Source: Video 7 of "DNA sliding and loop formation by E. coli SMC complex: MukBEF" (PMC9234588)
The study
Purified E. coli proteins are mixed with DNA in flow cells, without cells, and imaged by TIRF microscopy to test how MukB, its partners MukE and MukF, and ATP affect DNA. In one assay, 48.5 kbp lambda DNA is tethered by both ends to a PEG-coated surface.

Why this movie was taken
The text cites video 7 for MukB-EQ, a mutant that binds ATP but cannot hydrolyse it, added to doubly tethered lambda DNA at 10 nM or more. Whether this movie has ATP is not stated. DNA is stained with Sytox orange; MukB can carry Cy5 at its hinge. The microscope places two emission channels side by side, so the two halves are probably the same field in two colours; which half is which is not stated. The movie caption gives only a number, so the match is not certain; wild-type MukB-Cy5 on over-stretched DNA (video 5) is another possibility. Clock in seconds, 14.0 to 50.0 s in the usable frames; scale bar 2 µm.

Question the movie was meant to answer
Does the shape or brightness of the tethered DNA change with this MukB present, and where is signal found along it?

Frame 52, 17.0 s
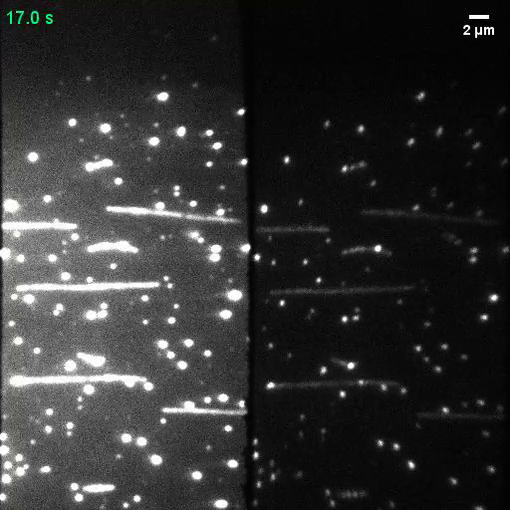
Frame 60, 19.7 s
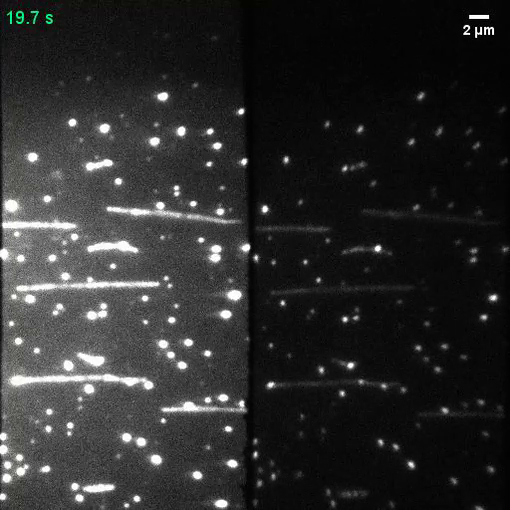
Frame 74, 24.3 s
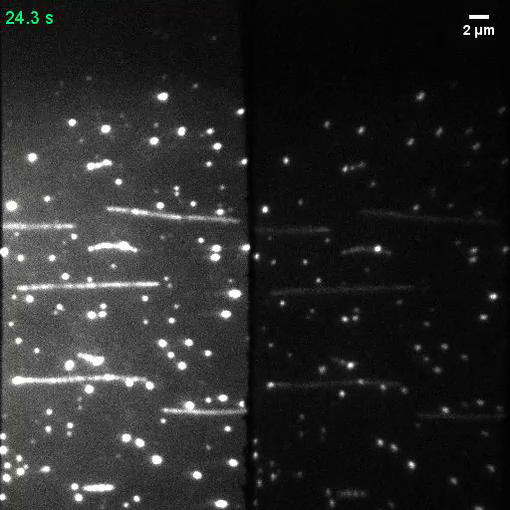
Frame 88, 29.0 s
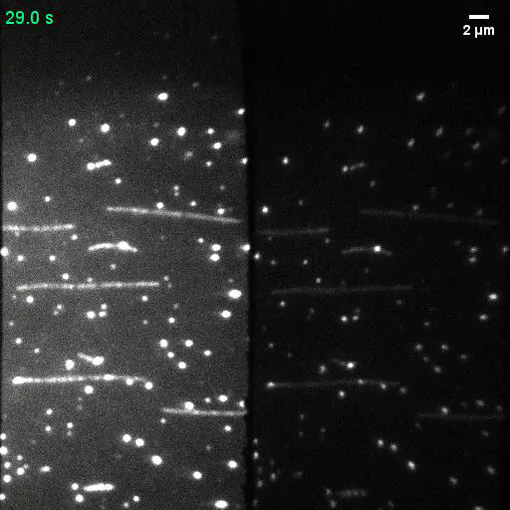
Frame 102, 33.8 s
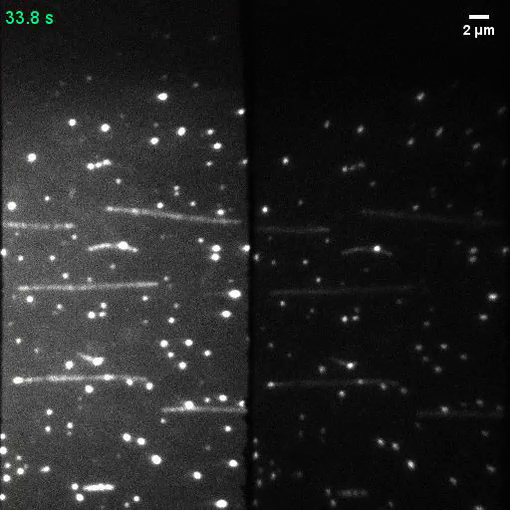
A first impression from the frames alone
MukB pattern stays at fixed places on DNA that keeps bending. Seen: as saturation falls away, the coat of the upper long tether shows dense and sparse stretches that keep their places for tens of seconds while the DNA bends. The earlier notes found no matching spot in the DNA view. Inference: MukB may sit in stable groups that do not slide on a DNA held at both ends. Alternatives are uneven bleaching of an even coat, small local DNA density differences hidden by noise, or a surface contact holding one stretch deeper in the TIRF layer.

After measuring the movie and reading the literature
MukB pattern stays put on some stretched DNAs
On three of five stretched DNA molecules the bacterial protein MukB forms an uneven coat that keeps its places for about 17 seconds while the DNA wobbles, but on two the pattern fades further, and chance placement of unmoving molecules explains the unevenness without special groups.

What does not fit comes first. Five tethers were measured, and on two (middle and left) the MukB pattern at the end hardly resembles that at the start (0.30 and 0.34), worse than bleaching of fixed molecules predicts on the middle one (0.8% of simulations as low) and marginal on the left (7.6%). 'MukB does not slide' is therefore a claim about three of five tethers in one movie. Exchange with solution and group size on DNA were not testable.

MukB, the SMC protein of E. coli, pulls slack DNA tight without ATP. On DNA already stretched between two anchors it forms a coat. The movie is very probably Video S5, wild-type MukB-Cy5, not the EQ mutant: layout and file order fit, and spots around the middle tether match Fig. 2C, though its plotted profile did not match uniquely.

On the upper tether, the one described, the observation holds. Its MukB profile correlates at 0.79-0.94 across frames 81-151 and not when shifted by 0.4 µm. The main patch does not broaden, but drifts about 90 nm. The DNA swings sideways with SD up to 0.15 µm and MukB swings with it (r about 0.95), without a pinch at the patch. The MukB/DNA ratio is not flat, and the DNA profile before the red laser is unrelated. The pattern is visible soon after that laser comes on and bright places fade more, so uneven bleaching did not create it. With ATP (mmc8, one control movie) almost no Cy5 lies on DNA.

Simulations with bleaching and noise reproduce the persistence with fixed molecules on the upper, lower and lower-right tethers; sliding at 0.002 µm²/s does so in 0-2.8% of runs. B. subtilis SMC without ATP slides at 0.07 µm²/s. On the lower tether DNA density contributes, which leaves two tethers clearly free of it.

'Stable groups' is not shown. From 22 bleaching steps, about 170-340 emitters sit on the upper tether; scattering them at random gives contrast 0.20-0.29 and a tallest peak of 1.5-1.7. The tether shows 0.21 and 1.55. Late contrast is slightly lower than bleaching predicts, so the estimate is rough.

The paper plots one such profile, calls it fairly homogenous and infers random loading; Figs. 1 and 3 do not address persistence. Static SMC binding and clusters without ATP are known from B. subtilis (PMC4725763). What is left is a modest bound on MukB sliding. Sparse labelling or two dyes would test it directly.

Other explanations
1. Stable cooperative MukB groups (reader's idea), about 12%. For: a dense patch stays, and a related SMC clusters. Against: contrast and peak height no greater than chance. Not excluded.
2. Slow sliding or exchange, everywhere or on some tethers, about 20%. For: middle and left tethers lose their pattern beyond bleaching. Against: three tethers exclude D of 0.002 µm²/s or more. Exchange was not tested separately.
3. Uneven bleaching of an even coat, about 3% on the upper tether. Patch and notch appear soon after the red laser comes on, and bright places fade more (patch 628 to 298, notch 209 to 135), the reverse of what would create them. Unequal fading could add to pattern loss on middle and left.
4. Local DNA density. Under 5% on the upper tether (r about 0). On the lower tether it contributes: r 0.80 with bulbs, 0.40 with bulbs masked, and the MukB/DNA ratio there follows MukB only weakly (0.25). So only the upper and lower-right tethers are both persistent and clearly not DNA-driven.
5. Surface contact, under 3% at the patch: no local minimum in transverse motion; other tethers not examined site by site.
6. Sytox leak, under 2%: about 4 counts against 200-540.

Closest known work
PMC4725763 (opened), nearest: B. subtilis SMC on flow-stretched lambda DNA alternates between static binding and diffusion (0.07 µm²/s without ATP) and at high concentration forms clusters, with or without ATP. Same: ATP-free SMC, static binding, uneven distribution. Differs: other protein, singly tethered DNA that compacts, many molecules slide.
PMC9234588 (source, opened): uneven but 'fairly homogenous' MukB profile at one time.
PMC13539107 (opened): ATP-independent eukaryotic SMC clusters that merge and exchange fast; no merging seen on the upper tether here.
PMC7875533 (abstract only): liquid-like yeast cohesin clusters.
PMC4937444 (abstract only): topological loading of MukB in bulk.
Left as new: only a bound on MukB sliding on stretched DNA, from 3 of 5 tethers in one movie.

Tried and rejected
Matching the Fig. 2C profile numerically: not unique. DNA density from frames 43-151: rejected because the right half gains signal with the red laser; frames 1-42 used. My first sliding simulation lacked bleaching and noise and covered the upper tether only; rerun per tether it no longer supports 'no sliding' on all five. Negative MukB/DNA correlation: middle -0.53, outside the shifted 5-95% range (-0.37 to 0.45); lower right -0.50 and left -0.20, inside it; not pursued, spots masked and few points. A control test failed on an indexing error and was redone. A bright blur at frame 135 near the left anchor is seen in one displayed frame.

